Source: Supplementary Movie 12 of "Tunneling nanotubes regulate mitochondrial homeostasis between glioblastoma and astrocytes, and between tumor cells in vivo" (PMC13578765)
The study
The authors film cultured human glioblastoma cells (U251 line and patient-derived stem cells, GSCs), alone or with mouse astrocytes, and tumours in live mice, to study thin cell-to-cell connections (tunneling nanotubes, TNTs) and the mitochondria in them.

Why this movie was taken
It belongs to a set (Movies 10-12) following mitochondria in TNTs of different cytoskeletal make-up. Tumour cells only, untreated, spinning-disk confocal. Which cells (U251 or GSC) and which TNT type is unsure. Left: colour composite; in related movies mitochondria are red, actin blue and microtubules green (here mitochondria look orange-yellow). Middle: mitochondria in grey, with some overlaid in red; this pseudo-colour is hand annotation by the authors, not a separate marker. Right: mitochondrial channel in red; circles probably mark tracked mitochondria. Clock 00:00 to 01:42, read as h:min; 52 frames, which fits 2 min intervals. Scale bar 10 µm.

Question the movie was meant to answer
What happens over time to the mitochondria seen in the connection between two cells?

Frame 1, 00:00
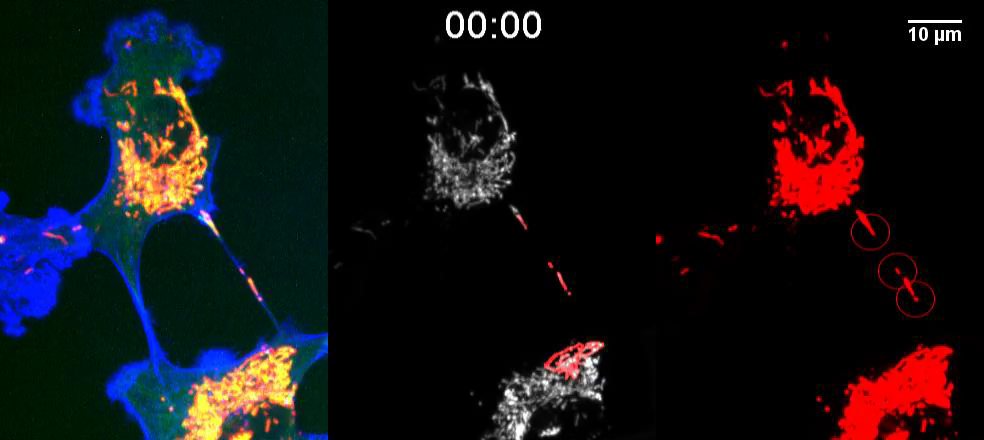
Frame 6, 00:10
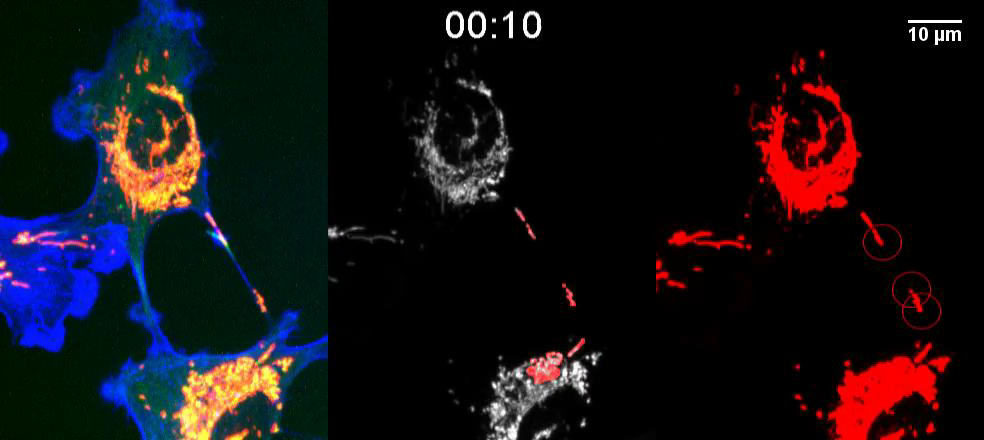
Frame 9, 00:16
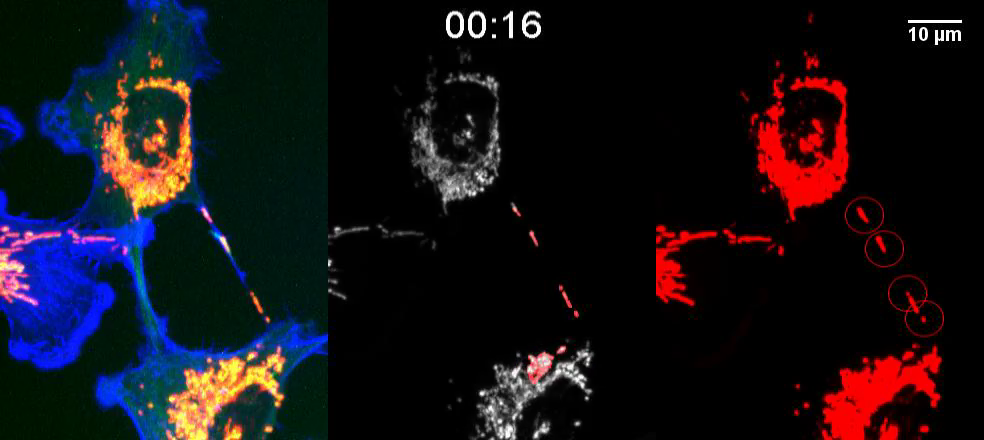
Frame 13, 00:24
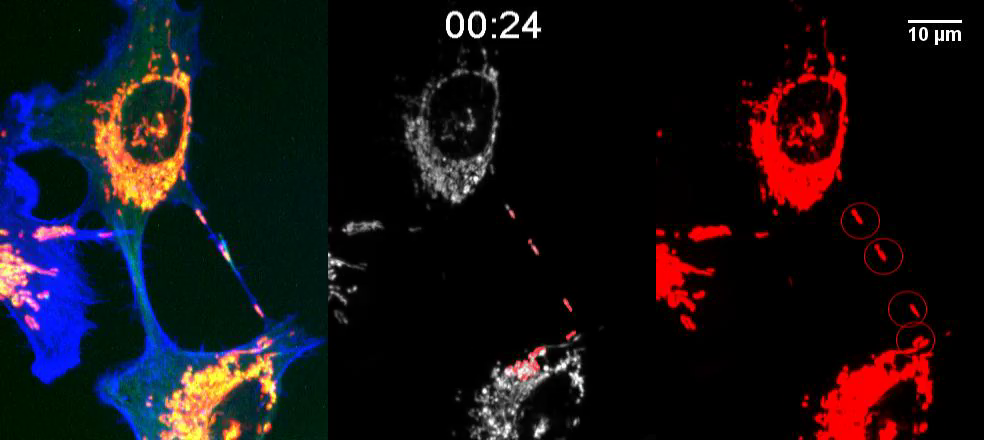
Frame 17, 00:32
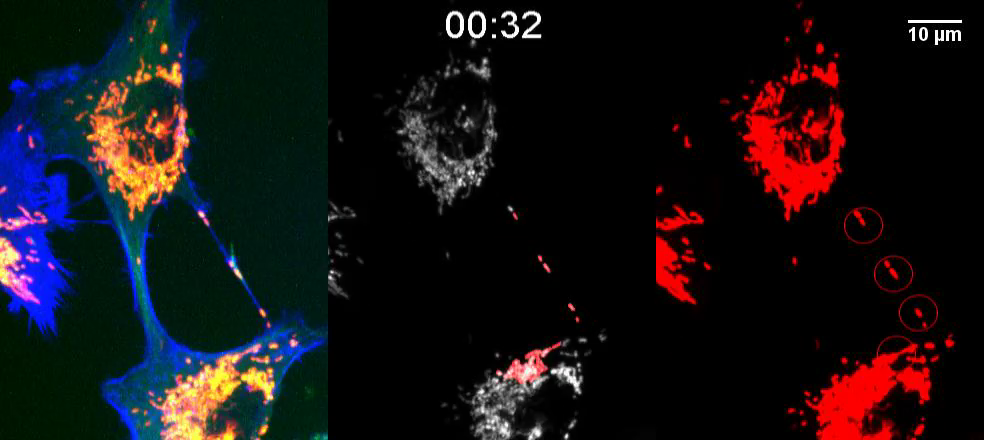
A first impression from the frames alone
The branched microtubule-rich segment may be the free tip of a lower-cell protrusion retracting along the bridge. Frames: the segment moves as one unit from the bridge mouth into the lower cell. Its side branch points sideways toward the arm early on (frames 3-6) and rearward toward the upper cell by about frames 13-20, like a free end dragged behind. Behind it the bridge has almost no tubulin signal and dimming actin. After arrival a tubulin-positive spur remains on the lower cell. Inference: the 'single tube' may be two overlapping protrusions, with the lower cell reeling its own back in along the upper cell's thread. The dimming actin would then partly be loss of overlap, and this mitochondrion would be retrieved rather than transferred. Alternatives are a microtubule bundle carried as cargo, a moving swelling, or a small filopodium on a swelling. This differs from the notes, which treat the bridge as one tube.

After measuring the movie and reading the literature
A compact microtubule packet rides along the bridge
In one filmed event, a mitochondrion crosses a thin bridge between two tumour cells with a compact, side-branched patch of microtubule protein that looks separate from both cells; whether it is cargo or the receiving cell's own arm being pulled back cannot be proved here, but the evidence leans against the arm.

What cannot be tested comes first: nothing in this movie shows which cell's membrane surrounds the moving segment, because both cells share one actin label.

What is seen, in one event, is clear. The bridge is called microtubule-based, yet most of its length carries almost no tubulin. The tubulin sits in a compact wedge around the second mitochondrion, with a leading taper and a forked rear. It leaves the upper cell's mouth, parks, then advances about 19 µm in 46 min into the lower cell. The fork is rich in tubulin and poor in actin at its tip. It points rearward in 22 of 22 measurable frames, swinging from left to right of the bridge between frames 9 and 10. The first reader saw this correctly.

Is it the lower cell's arm being reeled in? Such an arm, if microtubule-bearing, should keep a tubulin shaft to its owner. In 16 of 16 frames (5-20), tubulin 5.6-11 µm ahead of the wedge is at the level of the bridge behind it (13.6 v 13.1), while the thin fork reads 195-348. A few microtubules could still be missed. A growing recipient protrusion in Movie 11 is continuously tubulin-positive, by eye.

The actin evidence is split. If the wedge ended a second tube, actin should step down as it passes. In frames 13-18 the means are close (545 behind, 590 ahead); in frames 19-24 actin is lower behind in 6 of 6 frames (373 v 513), which favours the reader. But it halves again after the wedge has gone, so the bridge itself is thinning; cells fade only about 17%. Two later mitochondria cross the same way without a packet. The wedge's tubulin stays within 3%, which either idea allows.

I favour, at about 45%, a moving swelling carrying a mitochondrion and a short microtubule bundle with a splayed rear. Mechanism, origin and polymer state are untested. Movie 8 partly repeats it; the full pattern appears in 0 of 5 other movies.

Retrieval remains possible, at 17-20%. Movie 3 shows both cells' actin labels along one bridge, and published cryo-EM shows opposite-facing tips within one apparent nanotube.

The source paper reports mitochondria-filled dilations and transfer; I found no packet or fork in the passages read. The Fig. 2C image and the Supplementary Information PDF were not available. Nearest relatives are gondolas, opposite-facing iTNT tips, centrosome passage and neurite waves. Two-colour membranes and EB1 comets would decide.

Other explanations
(a) Free tip of a lower-cell protrusion retracting along the upper cell's thread (the reader's idea), about 20%. For: rear-pointing branch 22 of 22 frames; actin lower behind in 6 of 6 frames 19-24 (ratio 0.73) and in 4 of 6 frames 13-18; recipient spur; Movie 3 shows signal from both cell-specific actin labels along one TNT (its bleed-through was not tested). Against: no tubulin shaft in the sampled window, 16 of 16 frames; mean actin nearly equal in frames 13-18 (ratio 0.92), where loss of a second tube predicts an immediate step; actin behind halves again after the segment has gone (276 to about 141); actin bumps ahead move while the segment is parked. A recipient protrusion in Movie 11 keeps tubulin continuous to its cell, but that one is growing, was judged by eye, and is a single case.
(b) Actin/microtubule wave as on neurites, about 12%. For: actin bulge, side processes, tubulin. Against: neurite waves leave tubulin raised behind; here it is at bridge level.
(c) Small filopodium on a swelling, about 7%: explains a branch, but this one is tubulin-rich and actin-poor.
(d) Centrosome with a small aster, about 5%: centrosomes do pass TNTs; no marker, and the shape is a tapered wedge.
(e) Midbody remnant, about 3%: mitochondria pass freely, and there is a free branch.
(f) Bleed-through or display artefact as the whole cause: rejected; the branch has no matching red and background is not clipped.
Remainder: none of these.

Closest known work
Nearest for the favoured reading: PMC13578765 (opened, source): moving gondolas with mitochondria in TNTs of the same cells. Left as new: one event in which a compact tubulin patch with a free rear branch moves with the mitochondrion on an otherwise tubulin-poor bridge.
Nearest for the reader's reading: PMC6341166 (opened): one apparent TNT is a bundle of iTNTs; tips from opposite directions, read as extending or retracting, with vesicles inside; mitochondria bulge the tube. Differs: still EM of neuronal cells; no mitochondrion-bearing tip filmed.
PMC13232226 (opened, preprint): mixed microtubule polarity suggests both cells contribute; thin actin TNTs closed or unresolved. Differs: no moving packet in passages read.
PMC8467045 (opened): a centrosome moves within TNTs. Differs: centrin/pericentrin-marked, not tied to a mitochondrion.
PMC4572865 (opened): continuous microtubules in PC12 TNTs with mitochondria moving along them. Differs: tubulin here is discontinuous.
PMC4805541 (opened): travelling actin waves with more microtubules in and behind them on neurites. Differs: not raised behind here.

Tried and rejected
Bleed-through as the source of the segment: rejected; mitochondrion 1 has green/red 0.32-0.45, slightly above 0.28, so small tubulin on other mitochondria is possible. Bleaching as the whole cause of actin loss: rejected (about 17% in cells v about 4-fold in the bridge), with blue saturation as a limit. Whole-bridge conveyor: rejected behind the segment, since the upper mitochondrion stays near 15-25 px as the segment leaves. Constant tubulin sum as proof of detachment: dropped, because a rigid tip would also give it. Frames 21-27 are not used for the gap (lower-cell mouth and growing tubulin). Not run: threshold and bleed-through variants of the tubulin sum; numeric version of the Movie 11 comparison. Searches for double protrusions, retracting TNT tips and moving microtubule fragments gave no match in titles/abstracts.

